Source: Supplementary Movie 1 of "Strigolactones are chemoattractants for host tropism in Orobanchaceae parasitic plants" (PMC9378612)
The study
The authors work with Phtheirospermum japonicum, a facultative root parasite of the Orobanchaceae that can live with or without a host. They place filter paper disks soaked in test chemicals beside seedlings and study how the roots grow, testing strigolactones (plant hormones that host roots also release) and synthetic analogues of them.

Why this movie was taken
It is a time-lapse of the basic disk assay. One 3-day-old P. japonicum seedling lies on nutrient-poor agar (0.7% INA agar) between two disks, each placed 5 mm from the root. The left disk was soaked in 1 µM Yoshimulactone Green (YLG), a synthetic strigolactone analogue; the right disk was soaked in 0.1% DMSO, the solvent control. Single panel, stereo microscope, seedling kept in the dark at 25 °C. YLG can give a fluorescent product when hydrolysed by strigolactone receptors, but the description mentions no fluorescence readout for this movie. One image every 648 s for 18 h (101 frames). No scale bar or clock is printed; the Methods give the disk diameter as 4 mm.

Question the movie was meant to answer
How does the root grow over 18 h between the two disks, and does its direction change relative to either one?

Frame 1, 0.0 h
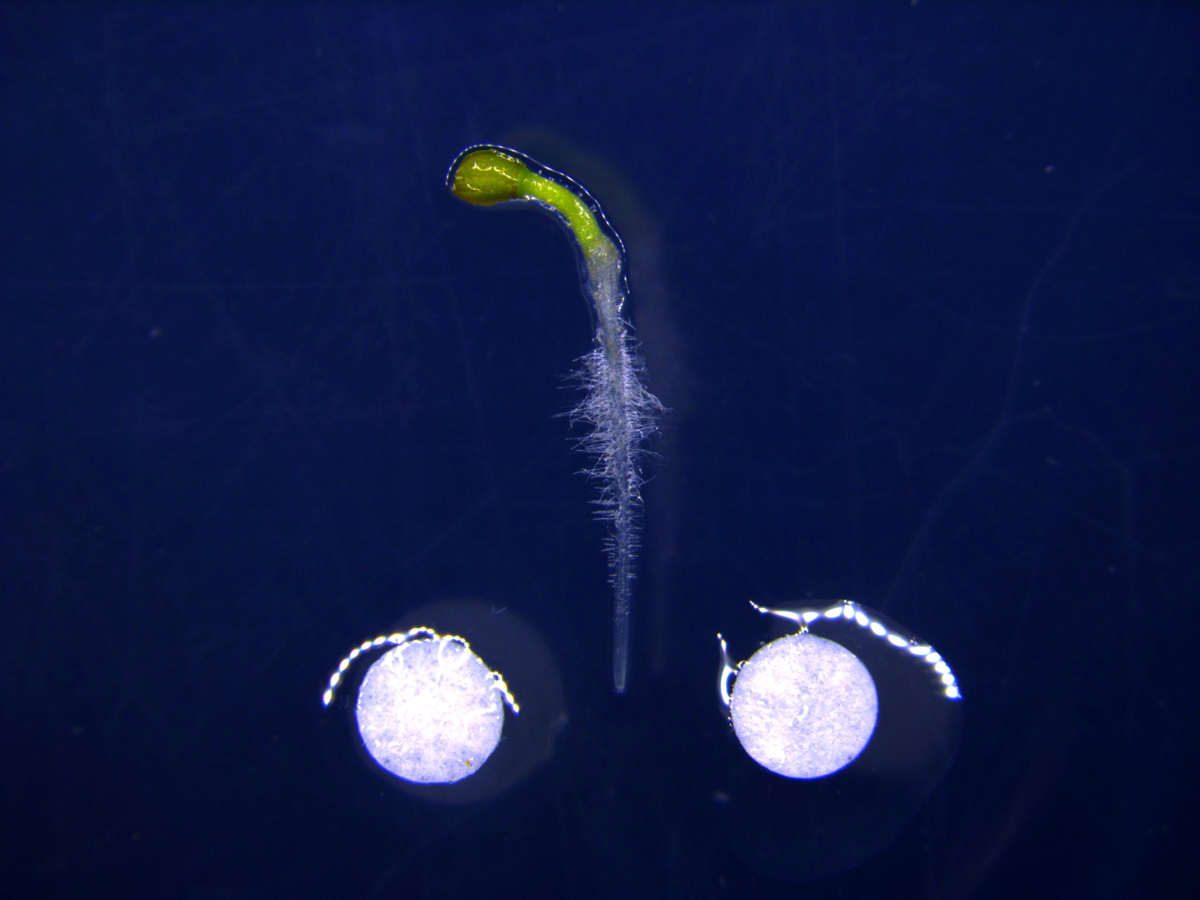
This young root parasite is still living independently, and its straight primary root gives a neutral starting point for testing whether a strigolactone-like signal can steer growth. The root lengthens as the meristem behind the cap makes cells that expand lengthwise in the elongation zone. Older cells stop elongating, and some epidermal cells grow out as root hairs. Here hairs are long and dense on the upper root, shorten toward the tip and are absent, apart from small bumps, from about the last 2.5 mm (scaled from the 4 mm disk), so this bare end probably contains the growing region. The green hypocotyl shows a seedling that has already made chlorophyll, though it is now kept in the dark, and the cotyledons are still enclosed by the ridged seed coat.

In other plants, roots turn when one flank elongates faster than the other, often through uneven auxin. Related parasites detect host strigolactones with KAI2d receptors, best known for triggering germination; whether such sensing guides this root is the question. YLG should diffuse from its disk and form a gradient across the tip, while the DMSO disk controls for solvent, moisture and contact with paper.

The tip now lies almost midway between the disks and shows no bend toward either, so later curvature can be read against this symmetry.

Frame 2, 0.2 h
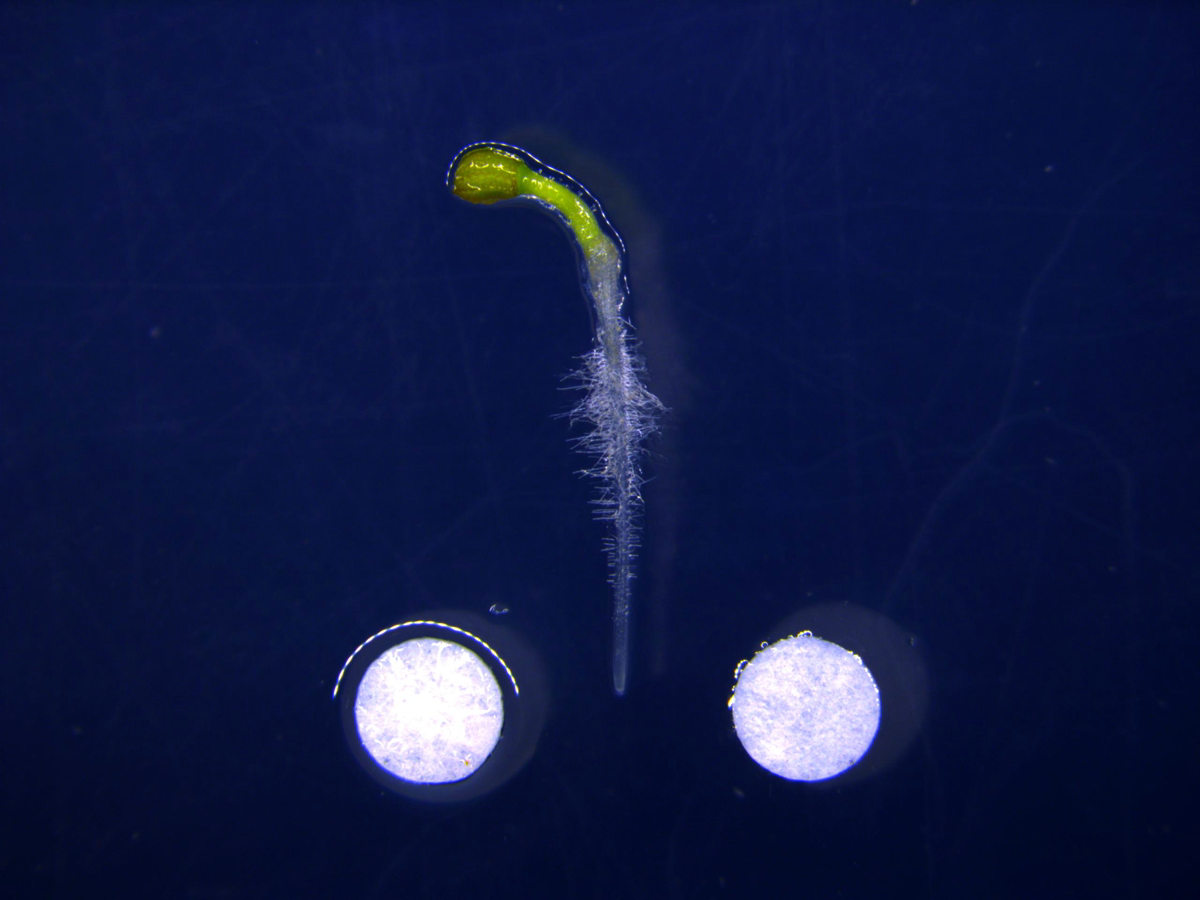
The root has not changed direction in these 11 minutes. Its tip still points straight between the disks, and any advance is too small to separate from measurement error. The hair pattern is also the same, so the growing end shows no sign of uneven elongation between its flanks.

What has changed is the chemical supply. Free liquid pooled around both disks has settled or drawn back, most clearly at the DMSO disk, where the wide film has shrunk to the paper's edge. It is probably soaking into the agar, with some perhaps drawn back into the paper or evaporating. Because this happens at both disks, it reflects wetting, not YLG.

The nearer edge of the YLG disk is about 3 mm from the tip. A small molecule typically diffuses less than 1 mm through agar in 11 minutes and needs hours to cover 3 mm, so the root has probably met little YLG yet. The lack of bending therefore says nothing so far about whether it can respond.

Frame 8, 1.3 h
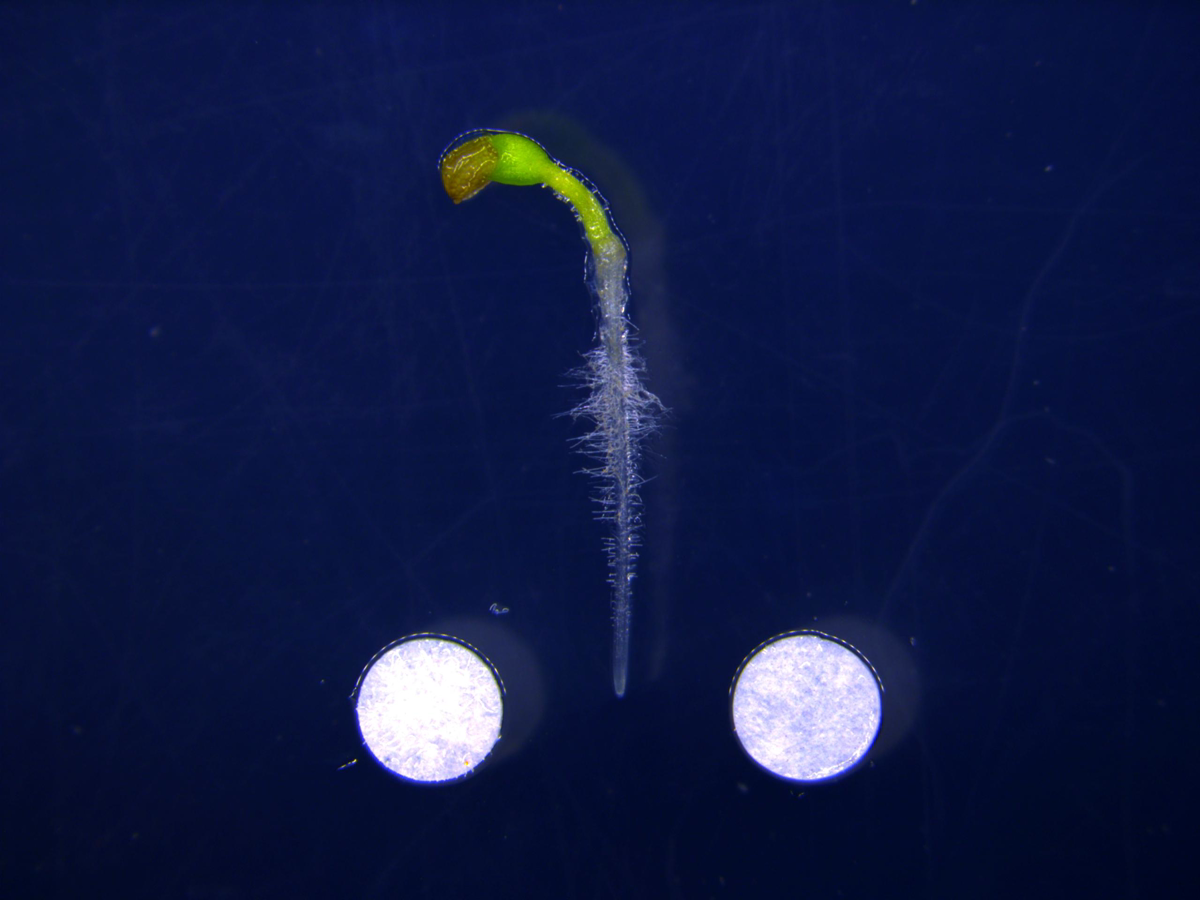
The seedling is shedding its seed coat as the cotyledons push out of it. A smooth green rim appears at the coat's lower edge by about 0.7 h, then bulges out quickly from 0.9 h while the ridged brown coat slides toward the cotyledon tips and tilts. Cotyledon cells probably swell by taking up water, stretching or splitting the coat and any remaining endosperm until it slips. The acceleration suggests stored pressure being released as grip is lost, rather than steady growth alone. Nothing links this to YLG; seedlings normally shed the coat at this age.

The root still points midway between the disks, with less than 0.1 mm of apparent advance, so elongation remains very slow or unresolved. Traces of YLG may now be reaching the tip by diffusion, but any gradient has not yet produced visible bending.

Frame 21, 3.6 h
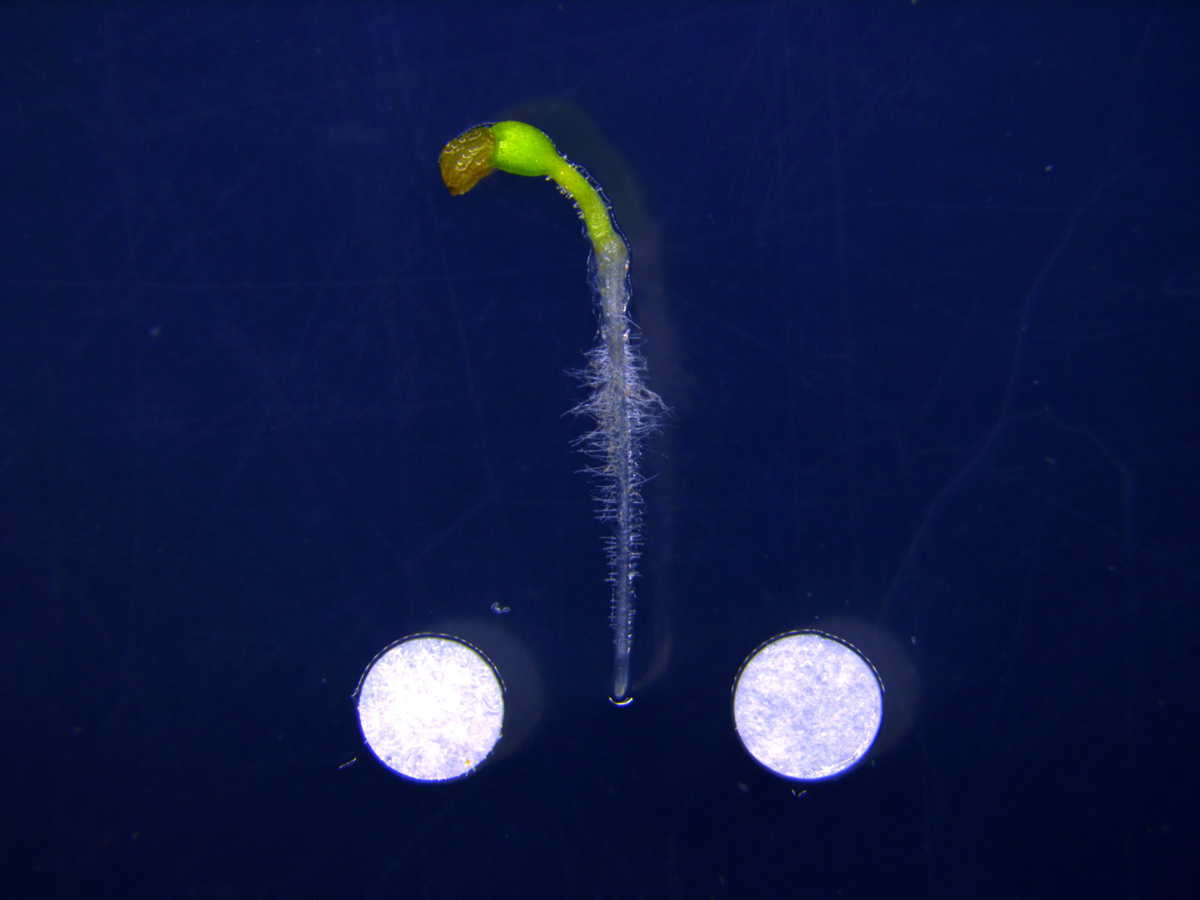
The root tip is probably turning downward into the agar rather than toward either disk. A faint displaced image of the root, brighter than the background and so not a true shadow, runs beside it, and the disks on the surface cast a similar one. Through 2.5 h its end hooks inward, and by 3.6 h it meets the tip, as expected if the tip is sinking toward the surface below that forms the image, perhaps the plate floor. A bright glint appears at the DMSO-facing side of the cap by about 2.7 h and becomes a full crescent ahead of it, suggesting that the tip is opening a gap in the gel or drawing up a meniscus. If the plate lies flat, gravitropism could explain this: the upper flank would be elongating faster than the lower. A steep descent would also hide elongation from above, so my earlier reading of very slow growth may be too low.

Short hairs now stand to about 1.4 mm from the tip, although it has apparently advanced only about 0.2 mm since the start. Epidermal cells are therefore probably maturing faster than new root is added, although the thinning water film may also expose hairs.

Sideways, the tip remains midway between the disks, although diffusion should by now be bringing some YLG to it. No directional response is visible yet.

The seed coat's slide has slowed sharply and it still caps the cotyledon tips, so shedding is incomplete. The water film around the shoot has thinned, and drying may be helping the coat stick.

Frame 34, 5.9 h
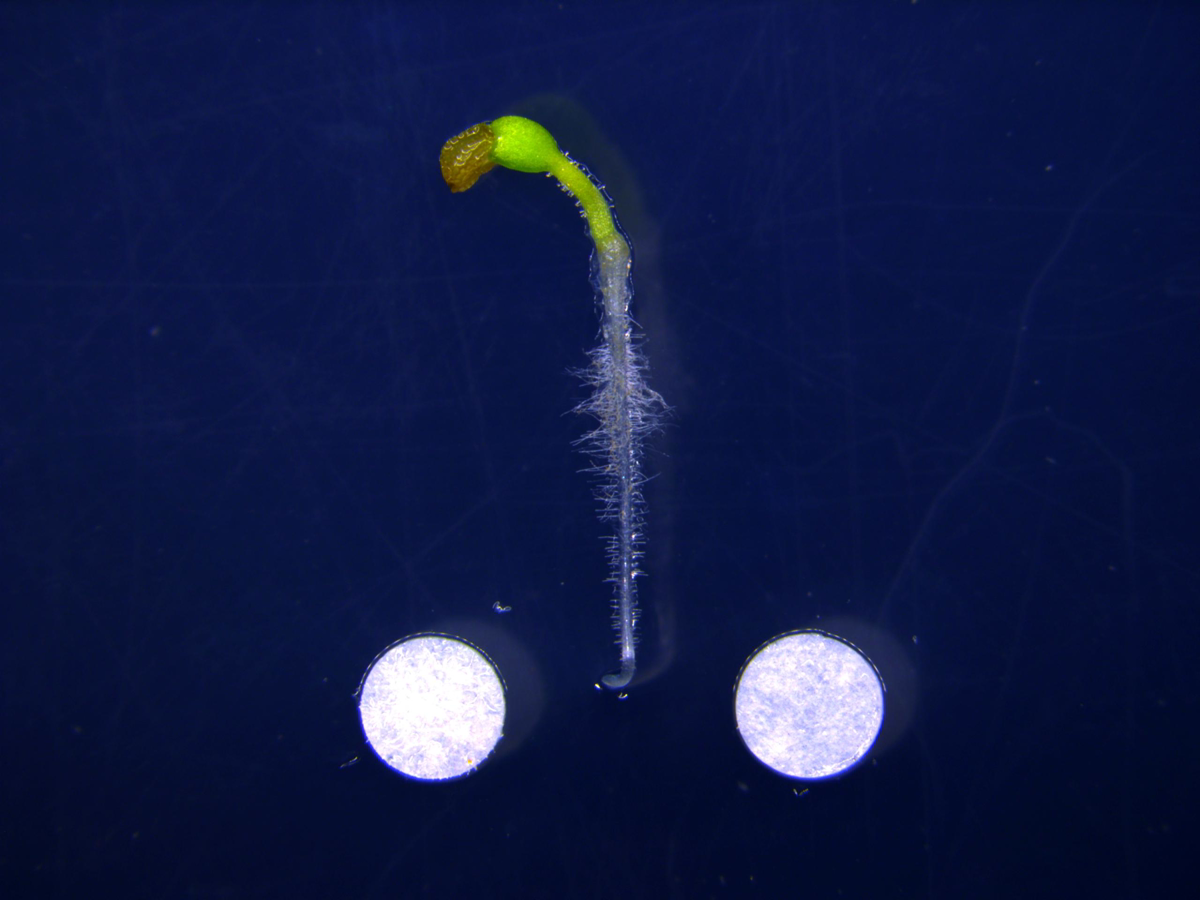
The root tip is now bending strongly toward the YLG disk. It is straight at 4.0 h and leans by about 4.1–4.3 h; by 5.9 h its last 0.5–1 mm lies nearly across the root axis. For that turn, cells on the DMSO-facing flank must have elongated more than those facing YLG. Short hairs now stand to within about 1 mm of the tip, so elongation is probably confined to this hooked end. As it hooks, the tip leaves part of the old crescent behind in the gel, marking where the cap had been.

The onset fits the few hours a small molecule needs to diffuse about 3 mm through agar. Other work on this species found that at least two KAI2d proteins are important for root tropism to host strigolactones (PMC9397475). Probably the tip senses more strigolactone-like signal on one side, and uneven auxin transport or response turns that into curvature; neither is visible here. The displaced image still meets the root at the hook, and the turn began soon after it first reached the tip, so contact with the plate floor could have triggered bending. Neither contact nor gravity on a flat plate would favour the YLG side. Chance or an inbuilt turn remains possible: Arabidopsis roots coil on horizontal plates lacking nitrate (PMC7288464), and one seedling cannot exclude something similar.

The older root has shifted slightly toward DMSO, probably pushed by the hook bracing against the gel.

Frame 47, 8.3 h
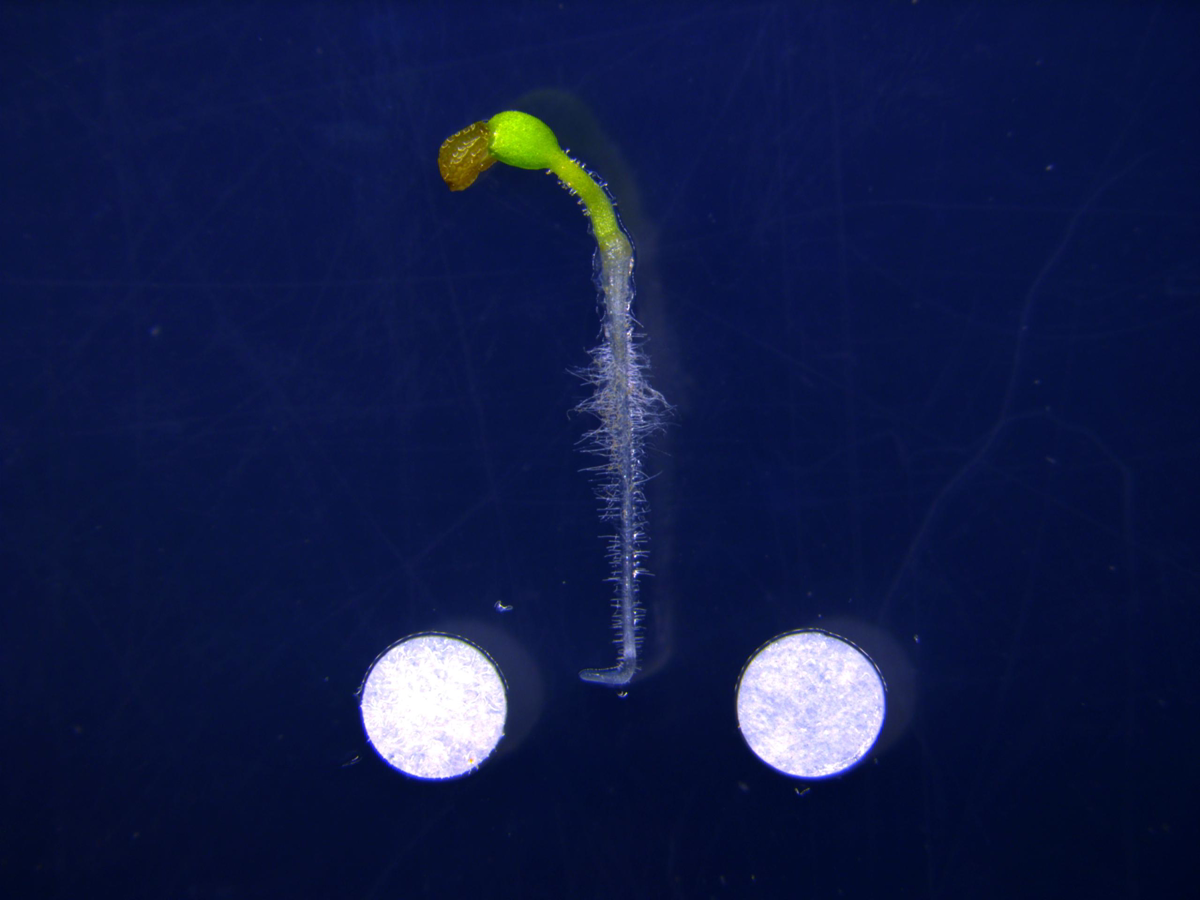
The root has completed its turn and is now growing toward the YLG side. The tip advances about 0.6 mm in 2.4 h (roughly 0.25 mm/h), while the bend stays in place behind it as a nearly right-angled elbow. The hairless segment beyond the elbow is about 1.3 mm long and fairly straight, so its two flanks are probably elongating almost equally again. Cells at the elbow have probably stopped expanding and fixed the curve.

The tip is about 2 mm from the YLG disk's edge, but runs across the old root axis instead of pointing at the disk's centre. It may be following a local chemical difference, with gravity and contact also shaping its path. No separate displaced image can be seen past the elbow, so the root may now lie near the plate floor. Hitting that surface could force a sideways turn, but would not by itself favour YLG.

The cotyledons remain capped, showing no further shedding.

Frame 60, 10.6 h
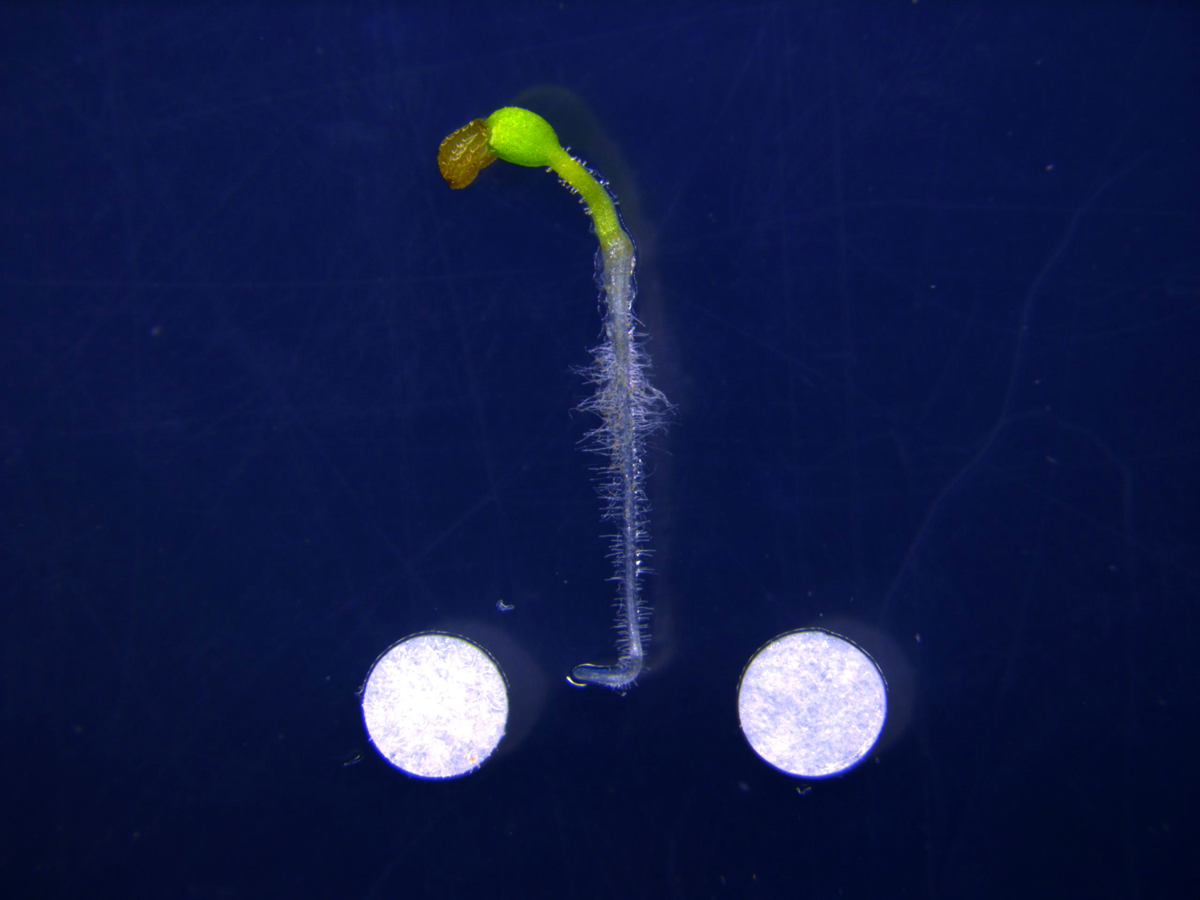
The root keeps its course toward the YLG side, but its advance has nearly stopped. Relative to the disks, its tip gains about 0.2 mm in 2.4 h, almost all of it before 9.5 h, and stands about 1.8 mm short of the YLG disk, while the elbow slips back roughly 0.1 mm toward DMSO. Some new elongation is therefore probably spent pushing the older root backward as the cap meets resistance from the gel.

A bright crescent appears at the cap by 9.9 h and widens by 10.6 h. It probably marks a gap or water film where the cap deforms the gel, as at 3.6 h. Because that earlier crescent formed just as the displaced image met the tip, it does not tell whether the cap is near the agar surface or the plate floor. Floor contact therefore remains possible as a trigger for the turn, though not as a reason for its direction.

Short hairs now show on the outer side of the elbow, meaning those epidermal cells are differentiating and the bend is being fixed. The tip shows no return to its old direction, so whatever redirected it either persists or has not been overridden. The seed coat stays in place.

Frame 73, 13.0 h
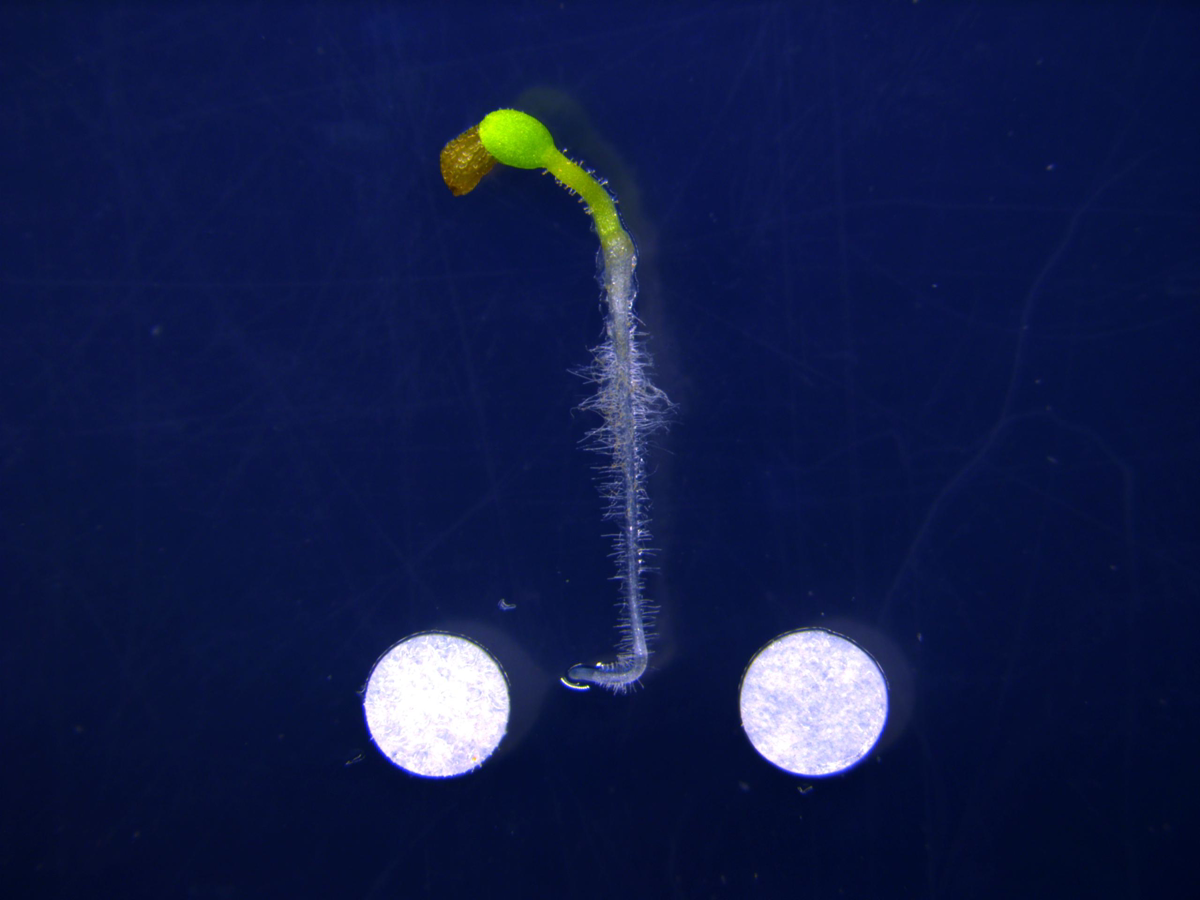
The root pauses, then resumes growth toward the YLG side, with its new segment arching. The tip hardly moves until about 12.2 h, while the elbow is pushed back about 0.1 mm toward DMSO, so the segment between them still lengthens during the pause. From about 12.2 h the tip gains roughly 0.15 mm, about 0.2 mm/h, and the elbow nearly stops moving. The straight segment seen earlier now curves near its end, with the tip dipping away from the shoot, and the bright crescent beneath the cap has lengthened. The cap is probably pressing into gel or a meniscus, and compression behind it could bow the soft elongation zone. Because advance restarts while the crescent is still long, the crescent is a poor gauge of whether the root is blocked. Faster elongation on the shoot-facing flank could also produce this curve, steering the tip toward the YLG disk's centre, but the new curve also leans slightly back toward the original axis, so it is not clear evidence of finer chemical tracking.

Short hairs now line the shoot-facing flank beyond the elbow as well as the outer one, consistent with maturation on both flanks.

The cotyledons slip farther out of the seed coat in one sudden step between 11.5 and 11.7 h, within a single 11-minute interval. That jump after hours of little movement suggests friction gave way to slow swelling; the coat still clings.

